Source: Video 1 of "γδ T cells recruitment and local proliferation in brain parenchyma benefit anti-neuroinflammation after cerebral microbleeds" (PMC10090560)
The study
The authors rupture a single capillary (about 5 µm wide) in the somatosensory cortex of living mice with a focused femtosecond laser, to model a cerebral microbleed, and study how γδ T cells, a small subset of T cells, behave afterwards and what they do in the brain.

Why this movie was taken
It belongs to the in vivo two-photon imaging through a cranial window, in which γδ T cells were imaged continuously for 20 minutes. The mice are TCR-δ EGFP/+ (Tcrd-H2B-EGFP crossed with TCR-α knockout). Green: γδ T cells. Red: blood vessels, labelled by rhodamine dextran in the plasma. The view is a 3D reconstruction in a box with X, Y and Z axes in µm; a small inset shows the whole box. Scale bar 20 µm. The movie opens with a text card. The white circle and thin lines appear to mark a tracked cell and its path; the blue object is not explained (possibly the injury site). No clock is visible in the frames supplied; the frame interval and the day after injury are not stated for this movie.

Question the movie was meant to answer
Do γδ T cells move after the injury, and if so, how and where relative to the vessels?

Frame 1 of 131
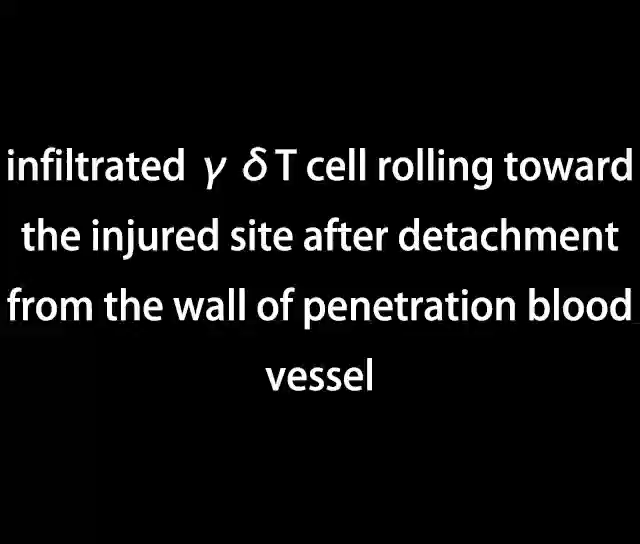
The system is the cortex of a living mouse, where penetrating vessels dive from the brain surface and feed or drain a dense capillary bed. Tight endothelium, basement membrane and astrocyte endfeet normally keep most T cells out of the parenchyma; the few that patrol the brain's borders sit mainly in the meninges and perivascular spaces. Rupturing one capillary spills plasma and blood cells into the tissue, and in other injury models microglia, astrocytes and endothelium respond with chemokines and adhesion molecules that can recruit leukocytes.

The reporter here is H2B-EGFP, a histone fusion, so the signal follows the nucleus of each γδ T cell and thin protrusions would go unseen. Dextran fills the plasma, marking the lumen rather than the wall. The TCR-α knockout lacks αβ T cells, which may alter γδ T-cell numbers and behaviour.

No tissue is visible yet, only the authors' card, which says an infiltrated γδ T cell leaves a penetrating vessel's wall and rolls toward the injury. That is a claim to test. "Rolling" usually means selectin-mediated tumbling along endothelium under flow; a detached cell outside the vessel would more probably crawl, driven by actomyosin.

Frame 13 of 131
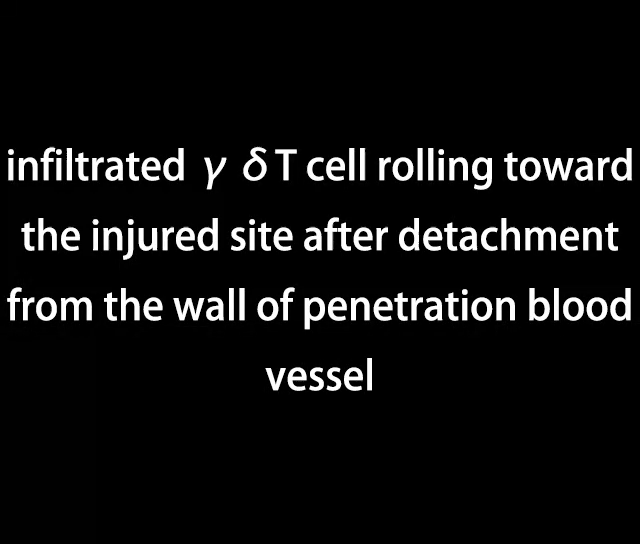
The γδ T cells and vessels have not come into view: the authors' card is unchanged through this interval, so it adds no evidence about detachment, direction of travel or the injury. These frames are also not part of the 20 minutes of imaging, so they should not count as a period when the cell stayed still.

When the tissue appears, the claim makes predictions that can be checked. A γδ T cell leaving the wall should show its H2B-EGFP nucleus first against the dextran-filled lumen of a penetrating vessel, then separated from it by a widening gap in three dimensions. A cell crawling through parenchyma would probably advance in fits and starts, as T cells do in other tissues, while one still carried or tethered in flow should keep to the vessel's course. Attraction to the injury would need net displacement toward it, ideally in several cells, because one track could also be a random walk.

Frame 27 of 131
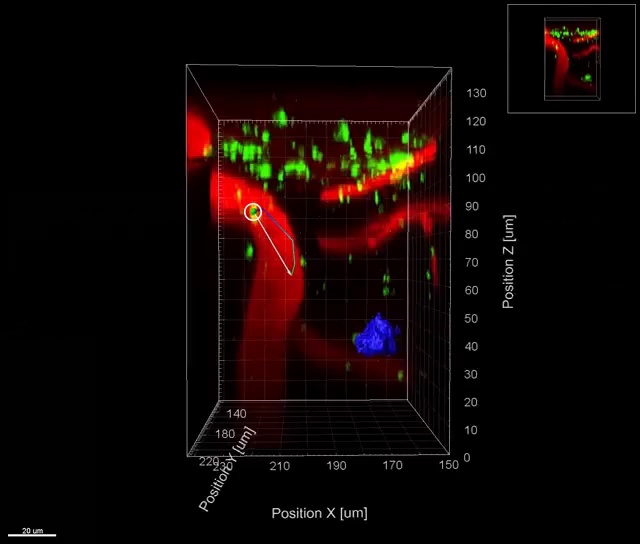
The γδ T cells are now visible, and most occupy a band above the cortex, around and between the superficial vessels. This is probably the meninges, a known γδ T-cell niche, so the brain's border holds a ready reservoir. Far fewer nuclei lie deeper, some beside the penetrating vessel, which curves down from the surface with a plasma column roughly 20 µm wide. Perivascular space along such a vessel offers a plausible route inward.

The tracked nucleus overlaps the vessel at its bend, but projection cannot tell whether it is in the lumen, on the wall or in front. Its drawn path follows the bend, with a net displacement of roughly 25–30 µm deeper, and stays over the vessel's outline, which suggests guidance along the wall more than clear detachment. Actual movement has yet to be seen.

The unexplained object lies deeper, near a faint branch. The inset shows EGFP-channel signal there, so it may be a rendering of clustered cells or autofluorescent damage.

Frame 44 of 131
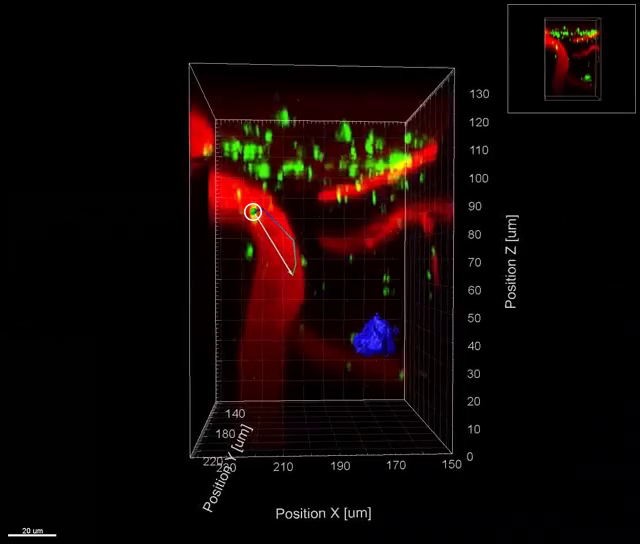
The γδ T cells show no migration of their own over this interval. The tracked nucleus stays at the penetrating vessel's bend, at the start of its drawn path, and its neighbours in the probable meningeal band and beside the vessel keep their arrangement. The small shifts fit a slight turn of the reconstruction, probably at a single time point, so this stillness cannot be read as arrest or firm adhesion to the wall.

The turn does give a weak depth cue. The unexplained object slides slightly relative to the tracked nucleus, as expected if the two lie at different depths along the line of sight. The true distance from the cell to that possible injury site would then be larger than it looks in projection, and a path that seems to point toward it need not do so in three dimensions. Whether the nucleus is in the lumen, in the wall or in the perivascular space remains unresolved.

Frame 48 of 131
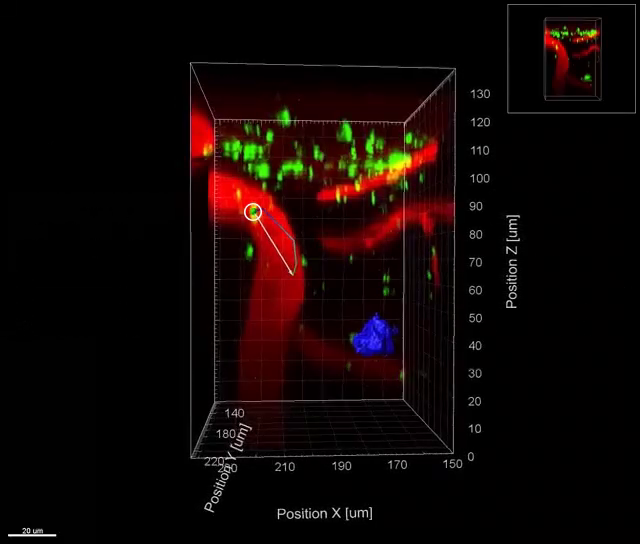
The γδ T cells again show no migration: the tracked nucleus remains over the penetrating vessel's bend, and the nuclei near the surface and beside the vessel keep their places while the reconstruction barely turns. Neighbouring cells staying so exactly fixed fits a single time point still on display, so nothing can be said about the cell's speed or adhesion.

The held view does bear on the state of the vessels. Dextran is confined to smooth columns, with no visible cloud of plasma around the unexplained object. If that object marks the injury, the ruptured capillary has probably sealed, as small vessels usually do by clotting, although a faint leak could fall below the display threshold. Any cue drawing γδ T cells would then more likely come from reactive glia, endothelium or clot products than from continuing bleeding, but this movie labels none of these.

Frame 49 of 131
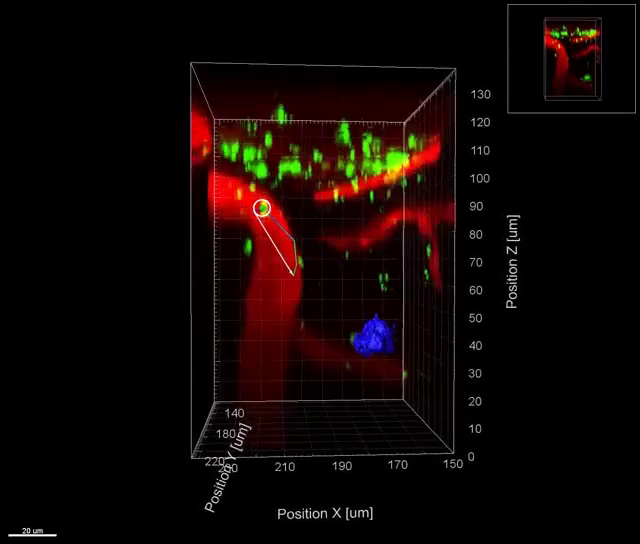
The tracked γδ T cell now makes its first visible move. Its nucleus advances about 4–5 µm along the penetrating vessel, toward the outer side of the bend, while the vessel and most nearby nuclei shift only slightly the other way, so tissue drift does not explain it. Faint deep nuclei and the vessel outlines change at the same moment, which supports the earlier reading that a single time point was being held.

The step follows the start of the drawn path but brings the cell no deeper; its slight rise toward the surface is matched by a roughly 2 µm rise of the nearest nucleus beside the vessel, so that part is probably tissue movement. The nucleus still overlaps the plasma column, giving no sign of detachment, nor yet of a turn toward the possible injury. A cell free in the bloodstream would normally be swept away between volumes, and selectin-mediated rolling would probably carry it much farther too. A step of about one nuclear diameter fits slow crawling on the wall or in the perivascular space better, probably actomyosin-driven, although the unknown interval leaves its speed open. Most neighbours hold position, so this is one cell's movement rather than shared recruitment.

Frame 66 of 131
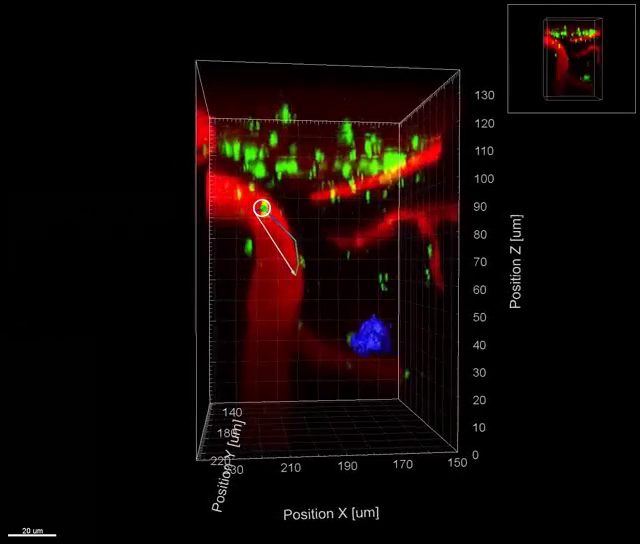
The γδ T cells make no further move. The tracked nucleus keeps its new place at the penetrating vessel's bend, and its neighbours keep their arrangement while the reconstruction turns smoothly, so a second time point is probably being held. This is not evidence that the cell paused or adhered firmly.

The turn gives a tentative depth reading. The lower vessel and the far end of the drawn path shift with the near side of the box, the possible injury site shifts slightly with the far side, and the tracked nucleus barely shifts. If so, the path follows the vessel's own course deeper and toward the viewer, while the unexplained object lies behind. That favours guidance by the vessel wall or perivascular space over direct chemotaxis to the injury, though a cue could still act along the vessel. The nucleus remains over the plasma column, so detachment is still unproven.

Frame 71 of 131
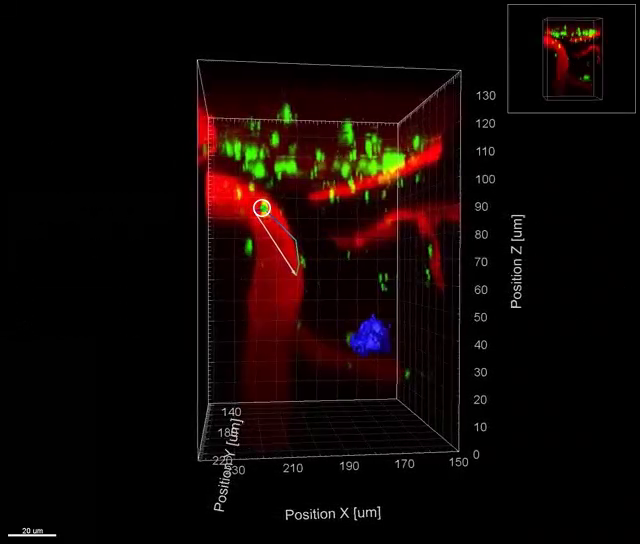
The γδ T cells did not migrate over this interval. The tracked nucleus stays at the penetrating vessel's bend and its neighbours keep their arrangement during a very slight turn of the view, so the same time point is probably still displayed and nothing can be inferred about adhesion.

The held view does set up a test for the next step. The drawn path has only a few straight segments, one of them about 15 µm or more in projection, so the cell was probably sampled sparsely and its route between points is unknown. Crawling T cells in other tissues cover several micrometres per minute, so such a step would be feasible if volumes were minutes apart. However, another γδ T-cell nucleus already sits at the vessel's edge beside the path's lower part. If the tracked cell arrives there, both nuclei should be visible; otherwise the track may have switched between cells.

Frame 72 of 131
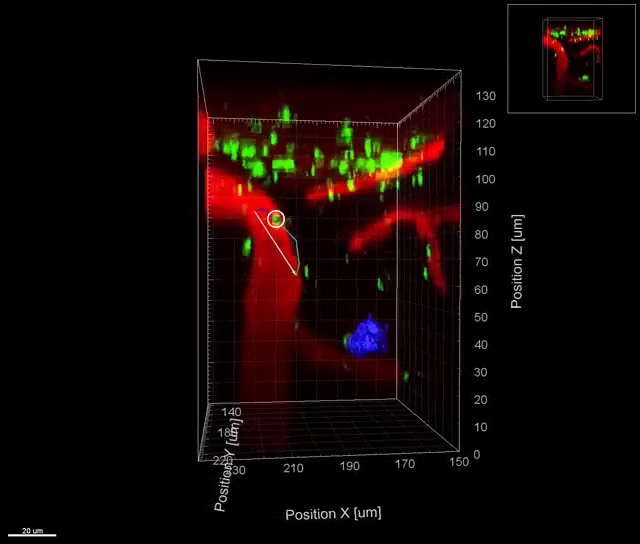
The tracked γδ T cell makes a second, longer move, and this one carries it inward. Its nucleus advances roughly 6–7 µm around the outer side of the penetrating vessel's bend, ending about 4–5 µm deeper, while most neighbours shift much less and the plasma column moves slightly the other way. Two successive small steps along the same curve fit crawling guided by the wall or perivascular space better than rolling in flow. The nucleus still overlaps the column near its outer edge, so detachment remains unproven.

An untracked γδ T-cell nucleus beside the path's lower part changes too: it lies about 4 µm deeper, with a narrow dark gap between it and the plasma. It may be moving away from the wall, although the vessel's own shift opens part of that gap, and vessel wall or perivascular space would also look dark.

The tracked cell covered less than half of the long drawn segment, so my earlier inference of sparse sampling from segment length was unsafe.

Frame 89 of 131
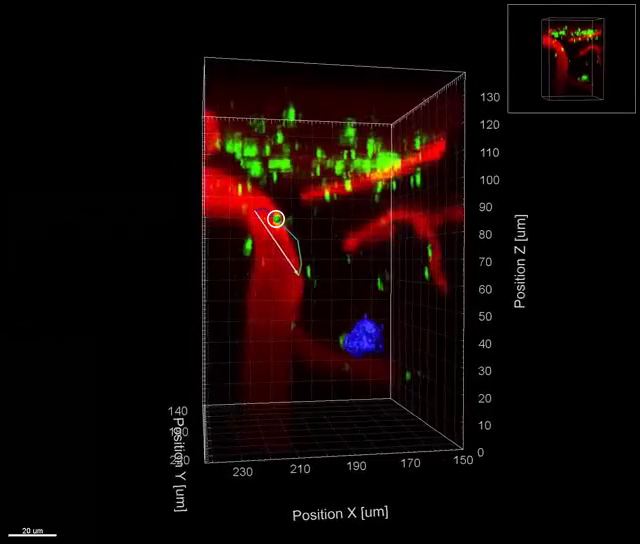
The γδ T cells made no visible move of their own: the tracked nucleus stays on the outer side of the penetrating vessel's bend while the view turns smoothly, so the third time point is probably still being held. That says nothing about pausing or adhesion.

The turn does strengthen the depth reading. The possible injury site shifts with the far side of the box, whereas the path's end and the untracked nucleus beside it shift together with the near side. That untracked cell therefore probably lies at a similar depth to the vessel edge it borders, and its narrow dark gap from the plasma persists, which fits a place in the wall or perivascular space.

EGFP signal abutting the unexplained object shifts with it, so the two are probably close in depth too. It may be a γδ T cell already there, but it could also be part of the signal from which the object was rendered.

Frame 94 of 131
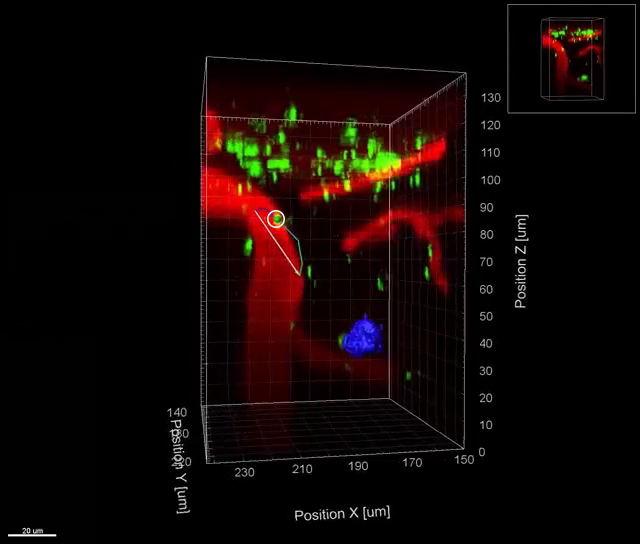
The γδ T cells show no new migration. The tracked nucleus stays at the outer side of the penetrating vessel's bend, still over the plasma column, and its neighbours keep their arrangement through a very slight turn of the view. The third time point is probably still displayed, so this is not a biological pause.

The two moves so far came 23 frames apart, so the clip probably shows about five volumes, while the drawn path has six points counting its start and end. A companion time-lapse from the same study carries a clock and steps by about 4.4 minutes per volume; if this movie used the same interval, which is a guess, six points span about 22 minutes, close to the stated 20. The tracked cell would then average only about 1–1.5 µm per minute in projection so far. That is slow beside the roughly 4–5 µm per minute of effector T cells crawling in inflamed spinal leptomeninges (PMC10151683), and would fit a cell adhering to a wall or squeezing through a tight perivascular space. Sparse sampling and projection could hide faster movement, including brief rolling between volumes.

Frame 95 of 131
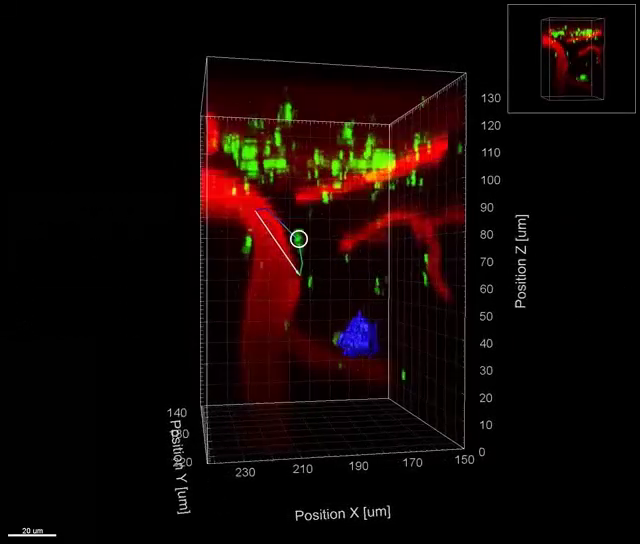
The tracked γδ T cell makes its longest move so far and now shows outside the vessel lumen. Its nucleus advances about 12 µm in projection, ending about 8 µm deeper, while the plasma column and possible injury site shift about 2 µm the other way. Its old place is empty and its new place was empty before, which supports one cell rather than a track switch.

The nucleus now lies beyond the dextran column's edge, its centre about 4 µm away, so it is probably in the wall's outer layers, the perivascular space or nearby tissue. That makes rolling in flow unlikely at this point. Whether it left the lumen or was always outside stays open, because it overlapped the column earlier.

The move shortens its projected distance to the possible injury, but the remaining path bends back alongside the vessel, so guidance along the wall still competes with chemotaxis. The untracked nucleus beside the lower path appears about 4 µm deeper, perhaps crawling inward too, but a faint EGFP spot already lay almost there, so a change of brightness between two objects is also possible. If volumes are about 4.4 minutes apart, the tracked cell's net speed here is about 2.7 µm per minute, faster than its first two steps.

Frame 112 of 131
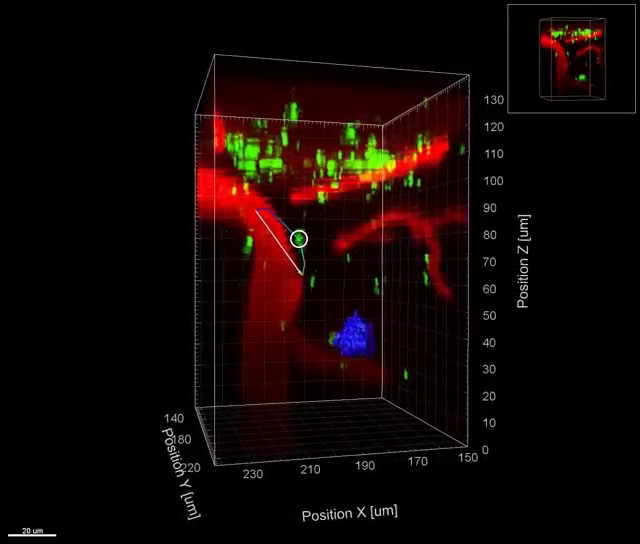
The γδ T cells show no new migration. The tracked nucleus keeps its place beside the penetrating vessel and its neighbours keep their arrangement during a slow turn of the view, so the fourth time point is probably still displayed and this is not a pause.

The held view firms up where the cell is. Its nucleus stays clear of the dextran column, and projection can hide a gap but cannot create one, so it is very probably outside the lumen unless dim plasma there falls below the display threshold. Its centre lies only about 4 µm from the column's edge in this view, which fits the outer wall or perivascular space, though true separation could be larger.

The path's end again shifts with the near side and the possible injury site the opposite way. The cell's remaining route therefore probably leads deeper along the vessel and toward the viewer, which still favours perivascular guidance over a direct approach to the injury.

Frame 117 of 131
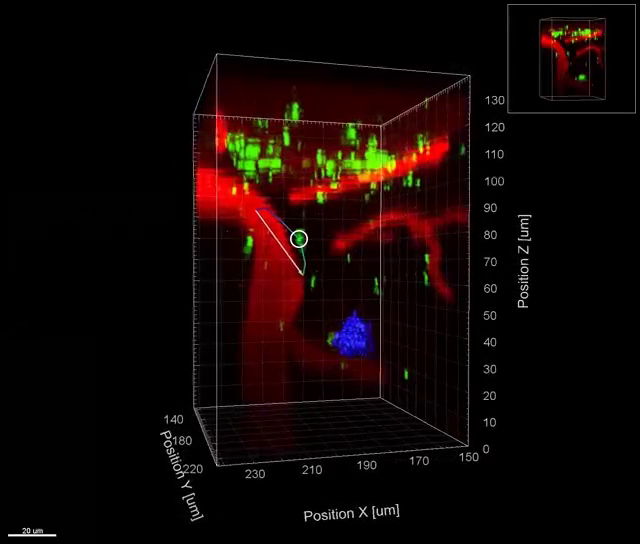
The γδ T cells show no new migration. The tracked nucleus stays just outside the plasma column of the penetrating vessel and its neighbours keep their arrangement through a very slight turn of the view. This is very probably still the fourth time point, so it does not show that the cell has settled in a perivascular niche.

The moves at frames 49, 72 and 95 put the next volume near frame 118, probably the last one shown. Two drawn legs remain: one runs about 10 µm deeper in projection, and a shorter one, about 5 µm, bends back toward the column's edge and ends within about 5 µm of the untracked γδ T-cell nucleus. The authors therefore probably tracked the cell for one time point more than the clip displays. Crawling along the wall predicts that the tracked cell will stay close to that edge, with both nuclei still visible; chemotaxis straight to the possible injury predicts a widening gap from the vessel. The nuclei look stretched along depth, probably from poorer axial resolution, so depth changes of a few micrometres are less certain.

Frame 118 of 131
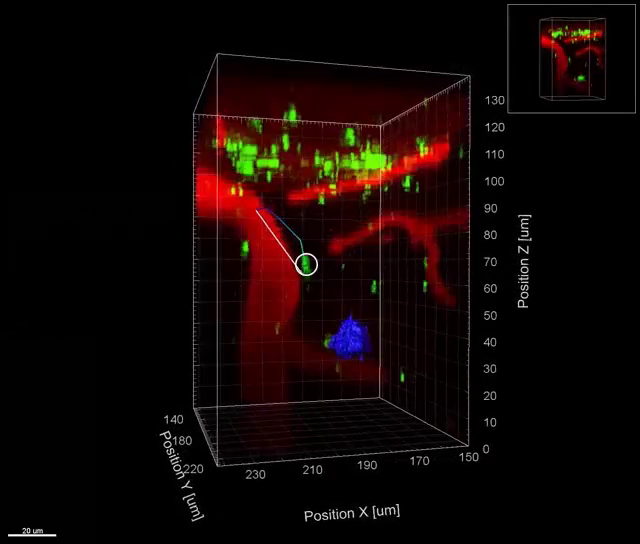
The tracked γδ T cell apparently makes another inward step beside the penetrating vessel. A nucleus now sits about 10 µm deeper and its old place is empty, while the column and possible injury site shift 1–2 µm back across the cell's course. Its centre is still only about 4 µm from the plasma edge, which fits crawling in the outer wall or perivascular space. The nucleus gets nearer the injury in projection, but following the vessel would do that too.

The test I set is only half passed, however, because the untracked nucleus below is no longer separate. The marked nucleus has become longer, about a third larger and faintly two-lobed, although a neighbour across the vessel dims. Its area matches the two earlier nuclei added together, so the tracked cell may have come up against the untracked one, or the two overlap along the line of sight. Alternatively the untracked cell dimmed or left, and one nucleus is simply stretched. The faint spot still visible deeper probably is not its remnant, since a similar spot, with the tissue drift, was there two volumes earlier. The step's length and identity are therefore uncertain.

The marked nucleus sits at the path's last corner, with a leg of about 5 µm still undrawn by the cell.

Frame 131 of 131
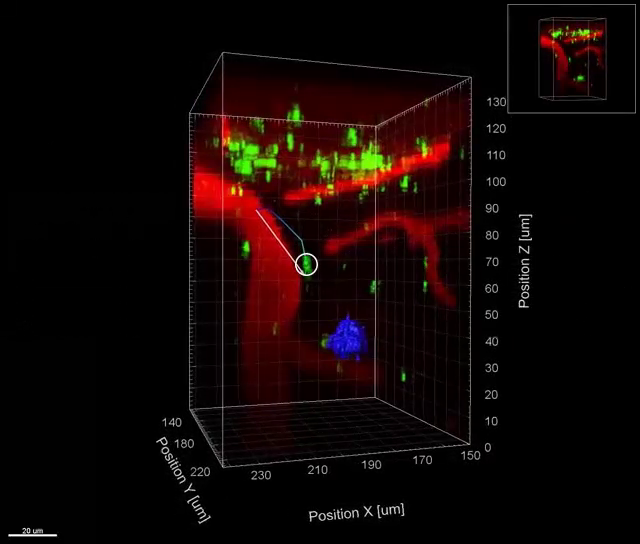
The γδ T cells show no new migration before the movie ends. The nucleus marked as the tracked cell stays just outside the penetrating vessel's plasma column and its neighbours keep their arrangement through a slight turn, so this is probably the fifth volume still on display.

The straight arrow joining the track's start to its end gives net displacement, whereas the shaded, angled line is the route. Its last short leg, about 5 µm deeper and back toward the vessel, is not shown by any cell movement here, so the clip seems to stop one time point before the track does.

The steps sum to about 34 µm for a net shift near 30 µm in projection, a persistent inward course if the last step belongs to the same cell. That fits crawling along the wall or perivascular space better than rolling. The cell ends roughly 35 µm short of the possible injury in projection, but the turned view hides depth: parallax puts the injury some 40 µm farther from the viewer, so the true gap is probably about 60–65 µm, down from about 85 µm at the start. The net course points roughly 45–50° away from the injury. Attraction remains plausible but unproven, because one selected track descending beside a vessel cannot separate chemotaxis from guidance, and most neighbours barely moved.

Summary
Γδ T cells occupy the brain's border: most H2B-EGFP nuclei lie in a probable meningeal band above the cortex, a niche where IL-17-producing γδ T cells are abundant in other work (PMC13088706), with a few deeper beside a dextran-filled penetrating vessel. Perivascular space along that vessel offers a plausible route inward. The authors' card fills frames 1–24. The tissue frames then hold five volumes, changing at frames 49, 72, 95 and 118, so the still stretches between them are not cellular pauses.

The tracked nucleus starts over the vessel's bend. It advances about 4–5 µm along the bend at frame 49, 6–7 µm at frame 72 and 12 µm at frame 95, when it first appears outside the plasma column. An apparent 10 µm step follows at frame 118. Net displacement is near 30 µm in projection, mostly inward, while most neighbours barely move. The drawn route has one further leg of about 5 µm that the clip does not show. Short successive steps beside the vessel suggest actomyosin-driven crawling, although shape changes and adhesion molecules are not visible.

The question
This movie answers partly. At least one γδ T cell moves: frames 49, 72 and 95 show it following the penetrating vessel inward, and frame 118 probably continues that course. Frames 95–131 place the marked nucleus just outside the plasma, in the outer wall, perivascular space or nearby tissue. Its earlier overlap with the lumen leaves detachment from the wall unproven, and rolling is unlikely once it is outside flow.

The cell does get closer to the possible injury site. Parallax from the turning view suggests its true distance falls from about 85 µm to about 60–65 µm, but its net course points some 45–50° away from the injury and stays about 4 µm from the plasma edge, which fits guidance by the vessel at least as well as direct attraction. Without an uninjured comparison or more tracks, attraction cannot be established. Speed is also only indicative: at the 4.4-minute interval of a companion time-lapse, the first three steps would be about 1–3 µm per minute in projection.

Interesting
The tracked cell's longest clear step is the one that carries it from over the plasma column to beyond its edge. It may have loosened adhesion or entered an easier perivascular path. Confidence is low: there are four steps, the last of uncertain identity, and depth is foreshortened. Faster three-dimensional imaging with basement-membrane and astrocyte-endfoot labels, then integrin blockade, would test this.

A second nucleus beside the same vessel shifts about 4 µm deeper at frame 72 and perhaps again at frame 95, then is no longer separate at frame 118, just as the marked nucleus becomes longer, about a third larger and faintly two-lobed. The two γδ T cells may have met along the vessel, or merely overlap in projection; the track may also have switched cells. Confidence is low to moderate. Photoconverting single cells and comparing vessels near and far from injury would help.

A bright EGFP-channel mass, much larger than the isolated deep nuclei, lies where the unexplained object is drawn, with a smaller signal against it from frame 48 to 131. In a companion movie the labelled injured spot is bright in both channels, so this is probably the injury itself, perhaps autofluorescent damage; the smaller signal could still be a γδ T cell retained there. Spectral imaging, reporter-negative injured mice and TCRδ staining would distinguish these.

